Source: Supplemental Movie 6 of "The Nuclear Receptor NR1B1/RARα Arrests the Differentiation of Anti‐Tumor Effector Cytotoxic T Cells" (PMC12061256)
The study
The authors use mice whose T cells lack RARα (RARα-KO) or over-express it (RARα-TG). They make CAR-T cells against human CD19 from wild-type, RARα-KO or RARα-TG CD8 T cells and test them on mouse tumour cells carrying human CD19.

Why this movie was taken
It is one of eight movies from the real-time cytotoxicity assay. Tumour cells (B16-hCD19 melanoma or MC38-hCD19 colon carcinoma) were seeded in 96-well plates; after 24 h the plates were moved to an IncuCyte S3 and CAR-T cells were added. The file does not say which tumour line, T-cell genotype or cell ratio is shown, or whether it is a control well. Single panel, 10× phase contrast in grey. Red marks objects positive for a caspase-3/7 reagent (apoptosis) and at least 150 µm² in area, a threshold meant to exclude dead T cells. Images hourly; printed clock 0 to 16 h. Scale bar 400 µm; field 1.75 × 1.29 mm.

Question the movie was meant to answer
Do tumour cells become caspase-positive during the assay, when, and how many?

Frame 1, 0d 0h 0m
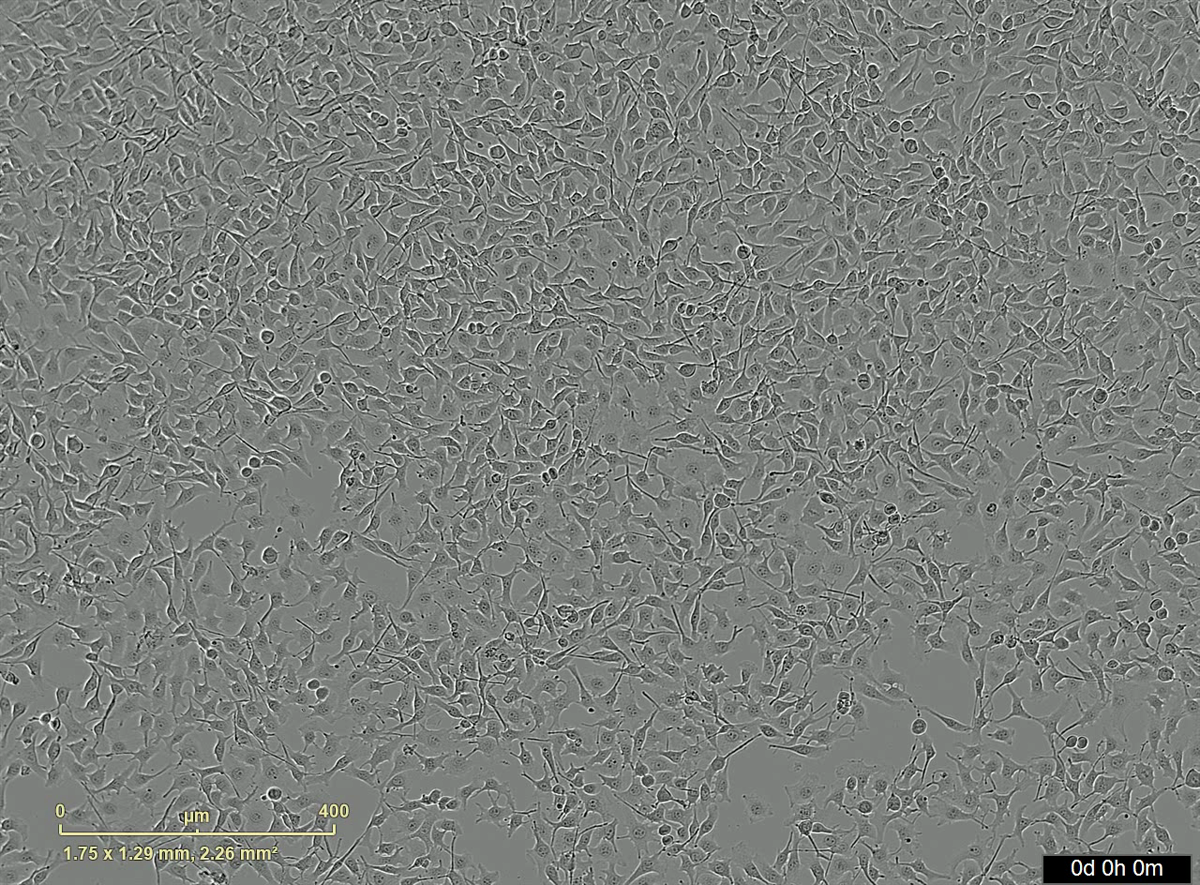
The adherent cells are mouse tumour cells given human CD19, the antigen that the CAR on CD8 T cells recognises. In other work, CAR engagement makes the T cell form a synapse and release perforin and granzymes. Granzyme B then activates caspase-3 and caspase-7 in the target, directly and through mitochondria, and Fas ligand can feed into the same pathway. The reporter therefore reads a late, committed step in tumour-cell death, and the assay asks whether, when and in how many cells that step is reached.

At time zero the tumour cells look healthy and firmly attached. Most are spindle-shaped or polygonal with long processes, and the flatter ones show clear nuclei and nucleoli. They form a nearly continuous layer that loosens into cell-free gaps on one side, so there is still room to spread and divide. Scattered round, refractile cells, some in pairs, are probably in or just out of mitosis, although a few could be detaching or dying.

No object is marked caspase-positive, so apoptosis starts from essentially zero by this criterion. I cannot identify T cells with confidence: a few small round bodies could be lymphocytes or debris, and a well with few or no T cells remains possible.

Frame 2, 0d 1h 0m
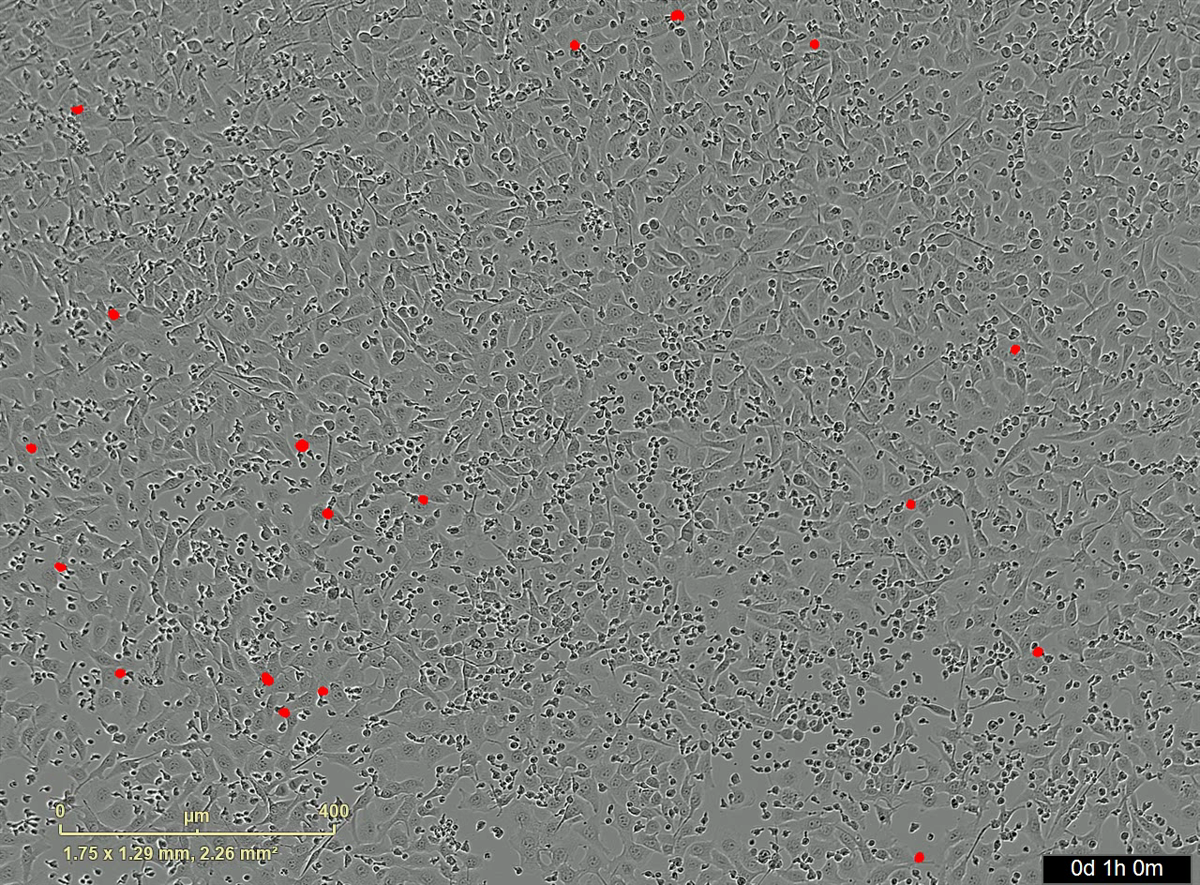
CD8 T cells have now reached the tumour layer. Well over a thousand small, dense cells lie on and between the tumour cells, singly and in clumps, and many are irregular or elongated rather than round, as crawling, activated lymphocytes tend to be. A well with few or no T cells is therefore ruled out, and the zero-hour image probably preceded their addition or settling.

About 18 caspase-positive objects have appeared, but they are not evidence of CAR killing. A companion well with the same kind of tumour layer and no visible T cells (Movie 5) also goes from none to about 30 in this hour. The reagent therefore probably arrived between the two images, so the earlier zero is not a true baseline, and fragile tumour cells alone could give this many signals. The objects are compact, about 16 µm across, roughly the size of a tumour nucleus and larger than a single T cell; touching dead T cells could still contribute.

Most tumour cells remain spread, with intact nuclei and nucleoli: contact is widespread, but death is still rare.

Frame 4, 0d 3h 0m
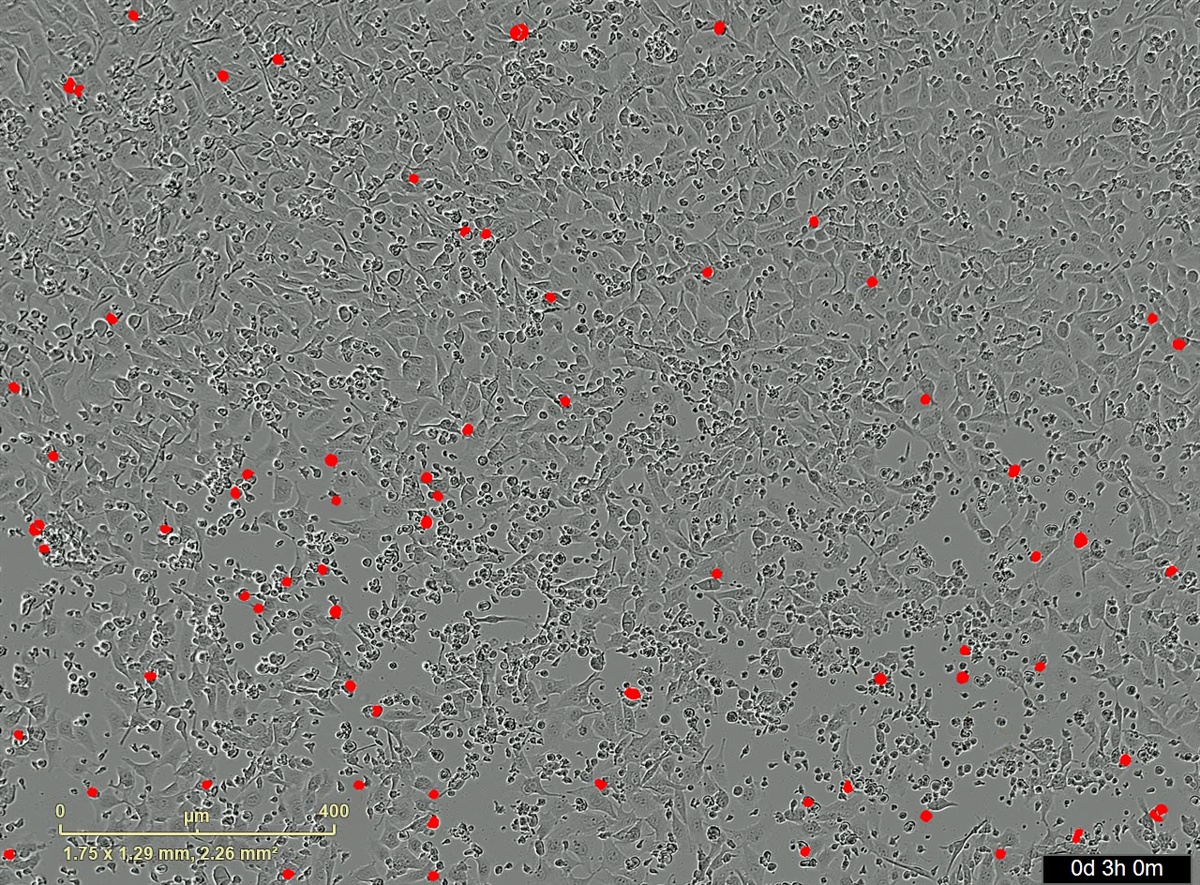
The tumour layer is losing its hold as caspase activation rises above background, which fits CAR-T killing getting under way. Caspase-positive objects rise from about 18 to just under 30 in the first hour, then to nearly 70 in the second. The well without visible T cells (Movie 5) instead falls from about 30 to 16 over the same hours, so the excess that goes with T cells becomes clear only at 3 h. At the same time, spread tumour cells shrink or retract and cell-free gaps widen, mainly where the layer was already loose; the denser region stays nearly continuous. T cells may outnumber targets more in the sparse region, or its cells may detach more easily.

T cells also gather into larger clumps, some probably around rounded tumour cells. In other work, activated CD8 T cells cluster through LFA-1 and ICAM-1 (PMC6143661), so clumping alone does not prove CAR recognition.

The layer has opened more than so few marked cells would suggest. Caspase activity may lag behind or be missed in dying cells, or living cells may be contracting. Fragile tumour cells alone no longer explain the rise, but dying T-cell clumps could still contribute.

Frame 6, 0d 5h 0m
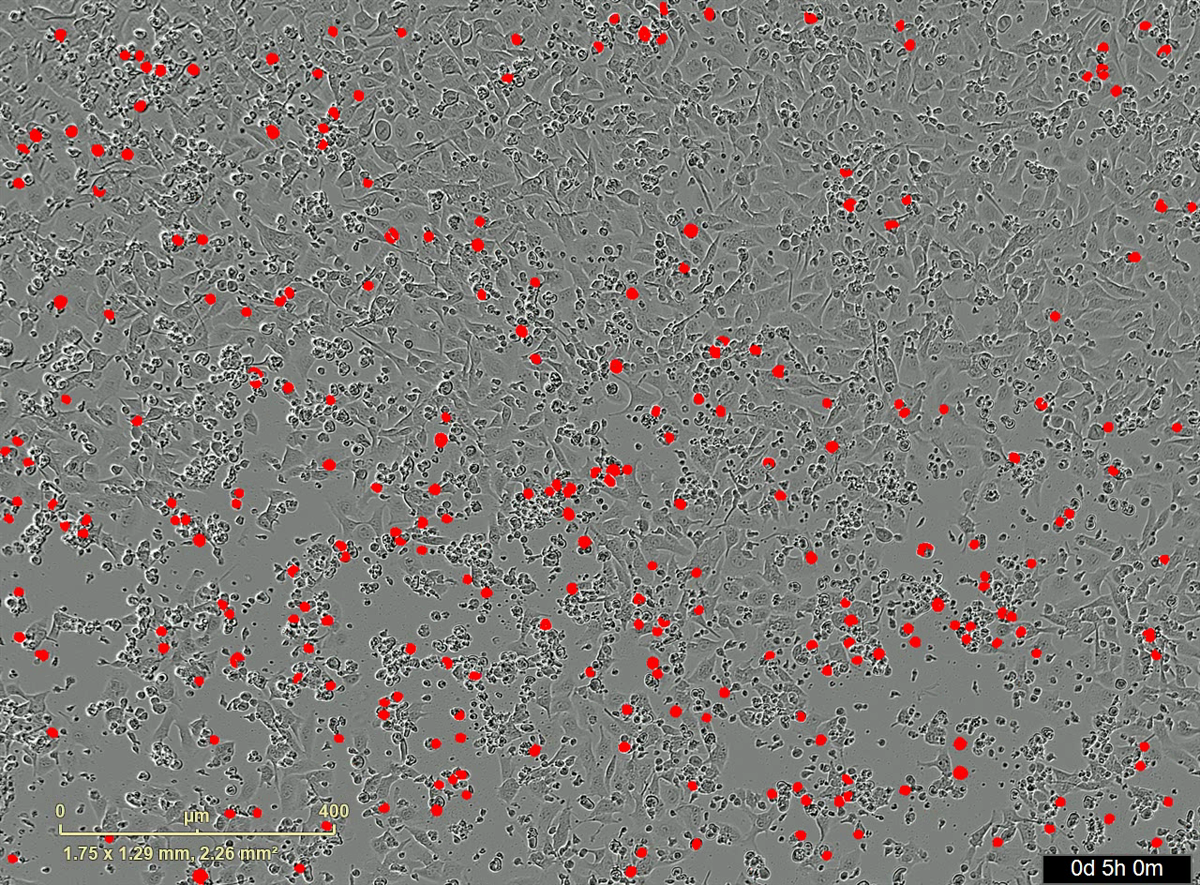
Killing now looks like a field-wide process: caspase-positive objects rise from nearly 70 to about 160 in the first hour and to about 250 in the second. They now also appear throughout the dense layer, so its cells are not protected, only affected later or less. The net gain per hour is still large, as expected if more T cells are finding targets and delayed deaths from earlier contacts are now registering. Serial killing could contribute, but hourly images cannot follow individual T cells from target to target.

The T cells draw into larger, tighter clumps, and several marked objects often sit in or at the edge of one clump. This suggests local group attack, probably helped by LFA-1–ICAM-1 adhesion, though dying T cells inside clumps could still add to the signal. Around the clumps, tumour cells retract and disappear as the gaps merge, so loss of attachment accompanies caspase activation. Many spread cells with clear nuclei remain, especially in the dense region.

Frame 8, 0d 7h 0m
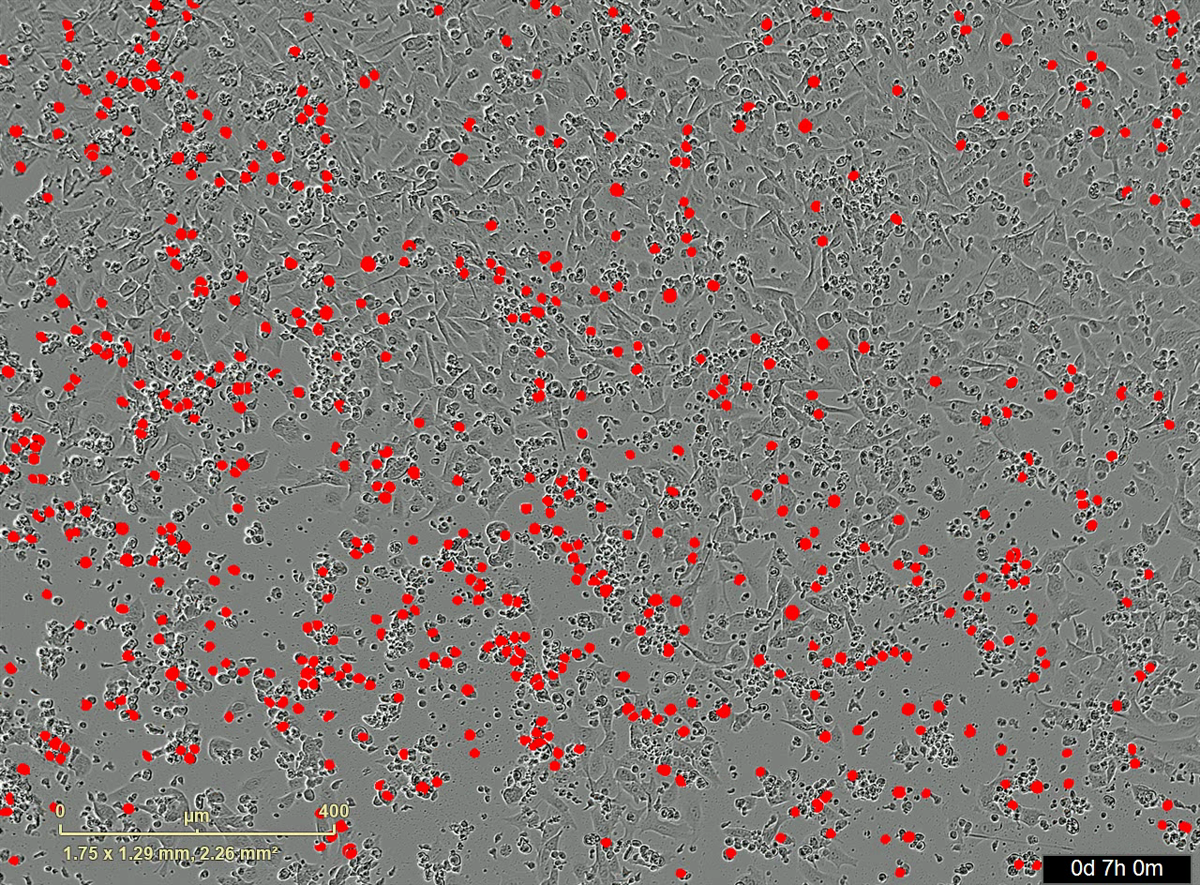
Killing steps up to a higher, roughly steady pace: caspase-positive objects rise from about 250 to around 390 in the first hour and about 515 in the second, gains of some 125–140 per hour against about 90 before. Doubling in two hours no longer means continuing acceleration, since each hour adds a similar number. T-cell killing capacity or the number of reachable targets may now be limiting. The count is only a net balance, because dead cells can detach or lose signal and touching objects can merge.

Death remains patchy. Marked objects multiply around T-cell clumps in the thinning layer and in one part of the denser layer, while much of the rest still holds spread cells with clear nuclei. Local T-cell number probably matters, though uneven CD19 levels or resistance to granzymes could contribute. Spread tumour cells keep disappearing as the gaps widen, and fine particles there are probably apoptotic fragments. Some spread cells persist right beside clumps, so proximity to T cells does not mean immediate death. In other work, most single T-cell contacts with melanoma cells were survived, and death followed several hits (PMC8410835).

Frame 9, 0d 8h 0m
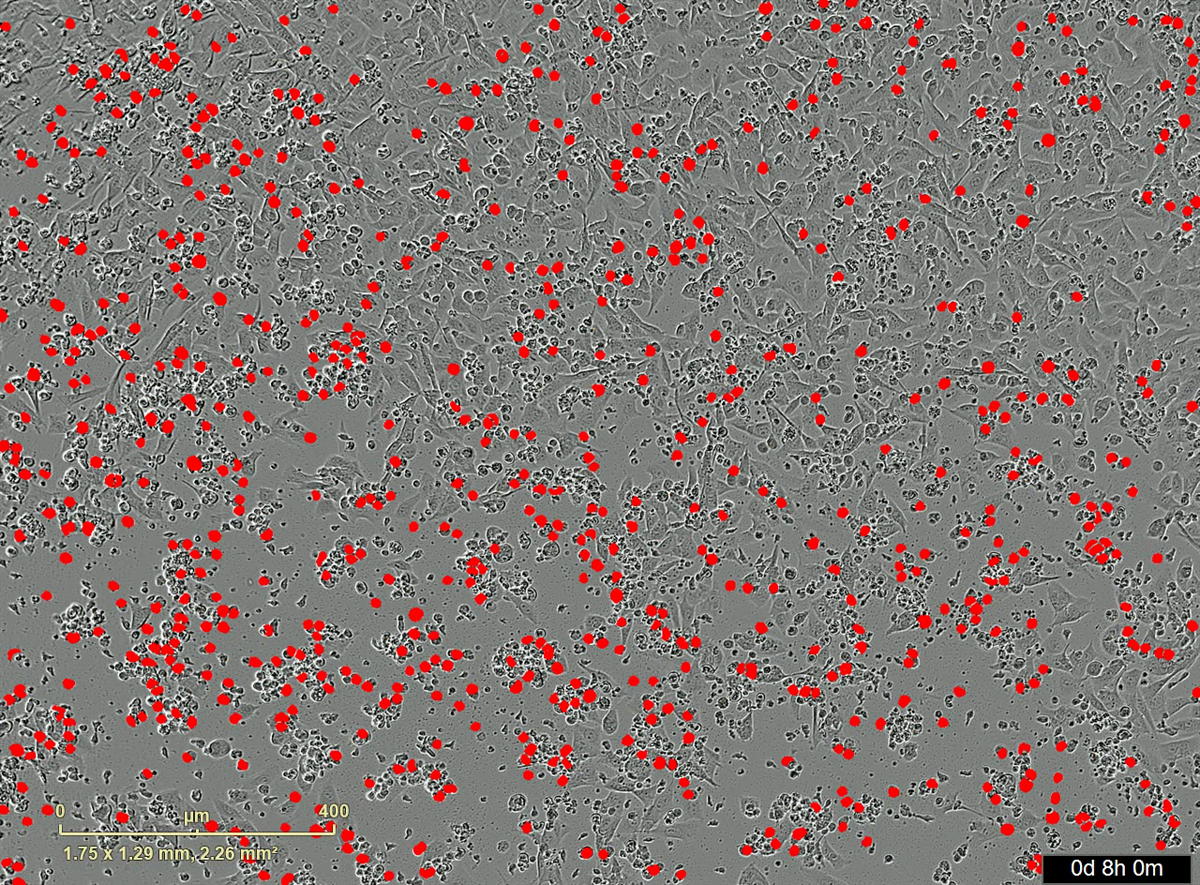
The CAR-T cells keep killing at least as fast: caspase-positive objects rise from about 515 to about 665, the largest hourly gain so far, with no sign yet that targets are running out.

Death can register almost together within one clump. A large T-cell clump at the edge of the denser layer goes from a few marked objects to about a dozen. Several tumour cells under joint attack could reach caspase activation together. Each object is about 16 µm across, near the size of a tumour nucleus or shrunken tumour cell and larger than a lone T cell, so a dozen dying targets packed into the clump is possible. The size cut-off removes smaller objects, however, and touching dead T cells or fragments could still contribute.

Below this clump, a flat, isolated tumour cell contracts and gains a marked object at its edge, while a nearby spindle-shaped cell shortens as T cells gather on it. Some large, rounded, grainy cells beside clumps remain unmarked. They may be dying before caspase activation or by a caspase-independent route, so the reporter probably undercounts damage. Many spread cells still survive in the dense region.

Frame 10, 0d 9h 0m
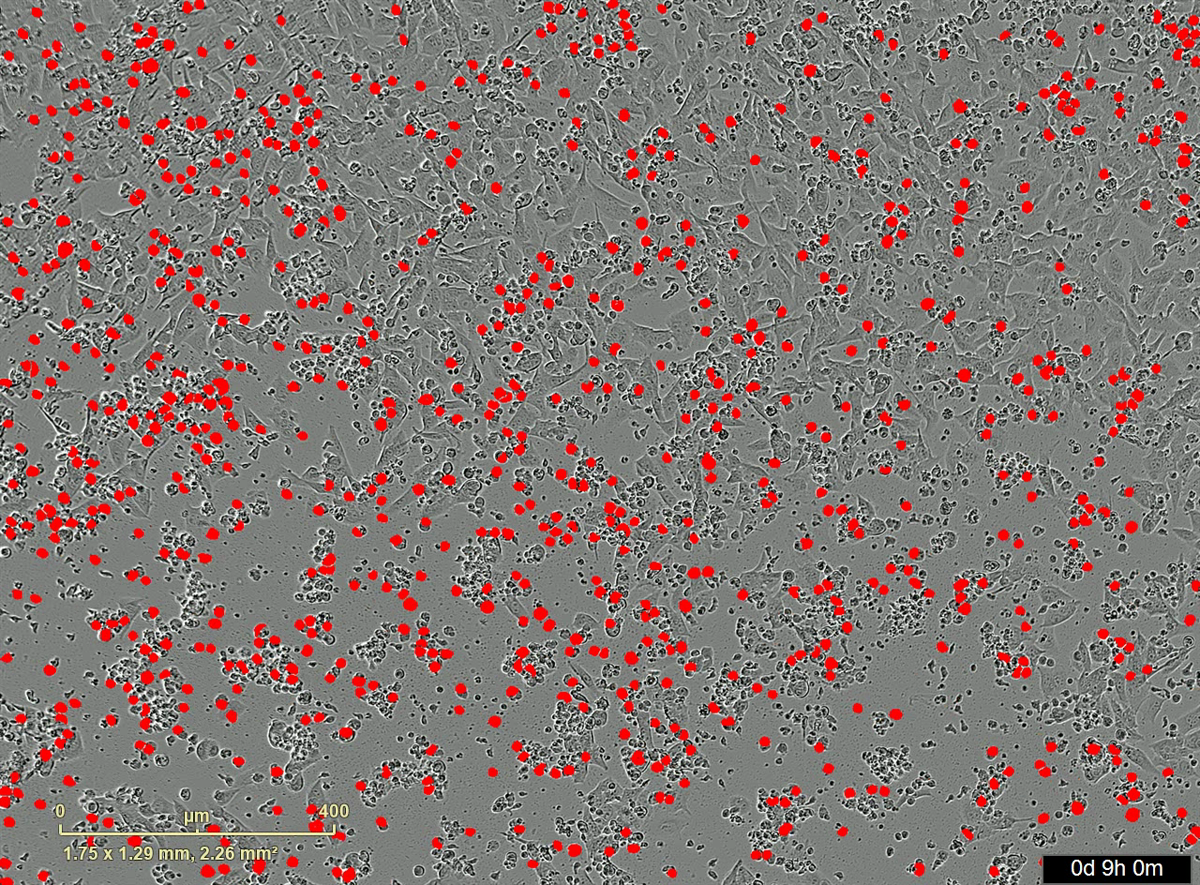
The CAR-T attack continues more slowly, and individual signals turn over within it: caspase-positive objects rise from about 665 to about 750, a gain of some 85 against about 150 in the hour before. New deaths may be starting to be offset by dead cells that break up, detach or lose signal, or live targets may be getting scarcer. About two-thirds of the gain is in the denser half of the field.

Two neighbouring clumps show the turnover. The one that lit up an hour ago keps only about five of its dozen or so marked objects, while the one beside it rises from around ten to more than twenty. Caspase commitment rarely reverses, so the lost objects probably moved away, lysed or fragmented below the size threshold; some may have passed from one clump to the other. The earlier burst therefore should not be read as a lasting count of tumour-cell deaths.

Below these clumps, the flat tumour cell that had contracted is now a faint, grainy remnant beside a marked object, consistent with death following retraction. Neighbouring spread cells narrow or round up among T cells, yet many in the dense layer remain attached with clear nuclei.

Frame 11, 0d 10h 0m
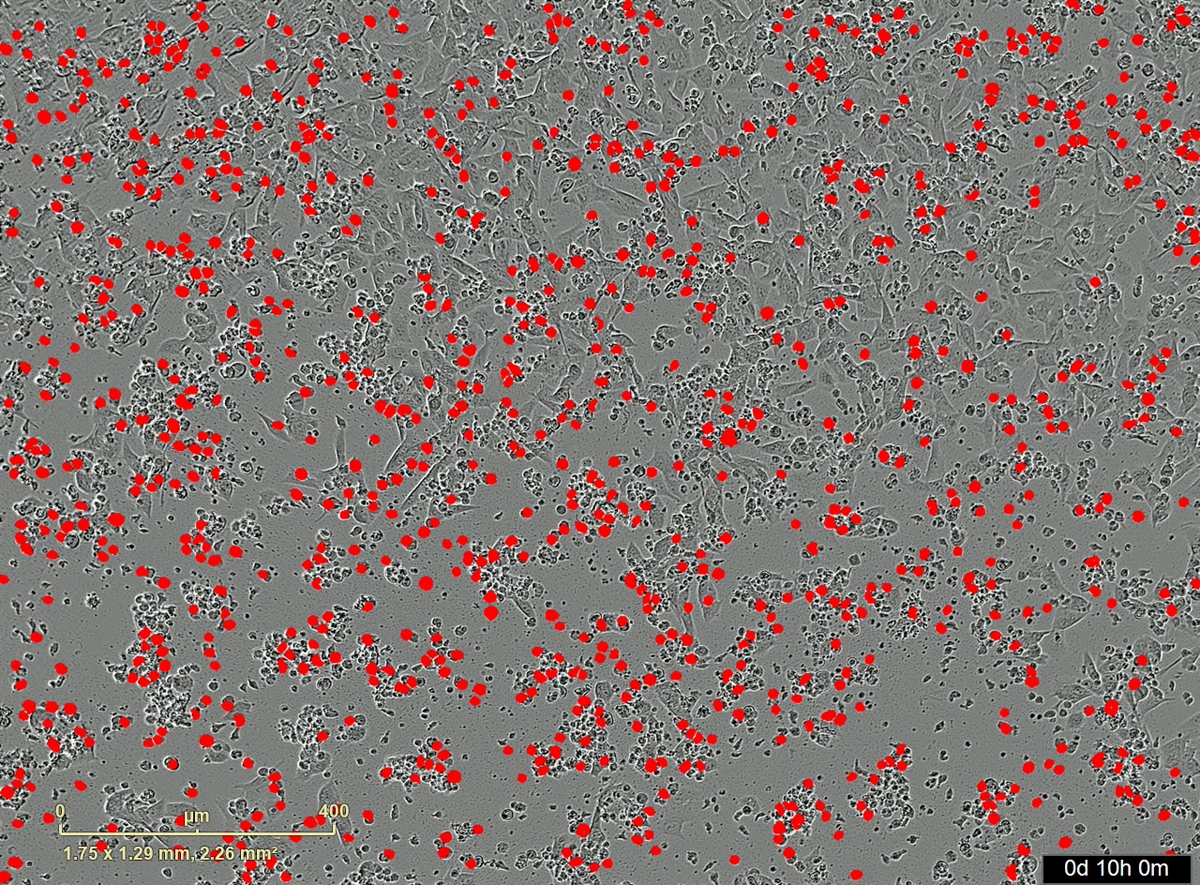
The CAR-T attack goes on adding caspase-positive objects faster than they are lost: the total rises from about 750 to about 840, a gain like the previous hour's and slower than the peak pace. Killing has slowed but is not yet in balance with signal loss.

Signals rise in both halves of the field, but local clumps differ. The heavily marked clump at the edge of the thinning layer drops from more than twenty marked objects to about fifteen, and neighbouring spread cells have gone, so it may be running short of live targets. In the least affected part of the dense layer, far from that clump, marked objects rise from about 110 to about 130. T cells there still have many spread tumour cells within reach, so killing is probably extending toward remaining targets.

Within the opened area, T cells and dying cells or remnants stay packed in compact clumps, yet several spindle-shaped tumour cells remain attached beside them. These survivors could be recently engaged, low in CD19 or resistant to granzymes; contact alone cannot tell which.

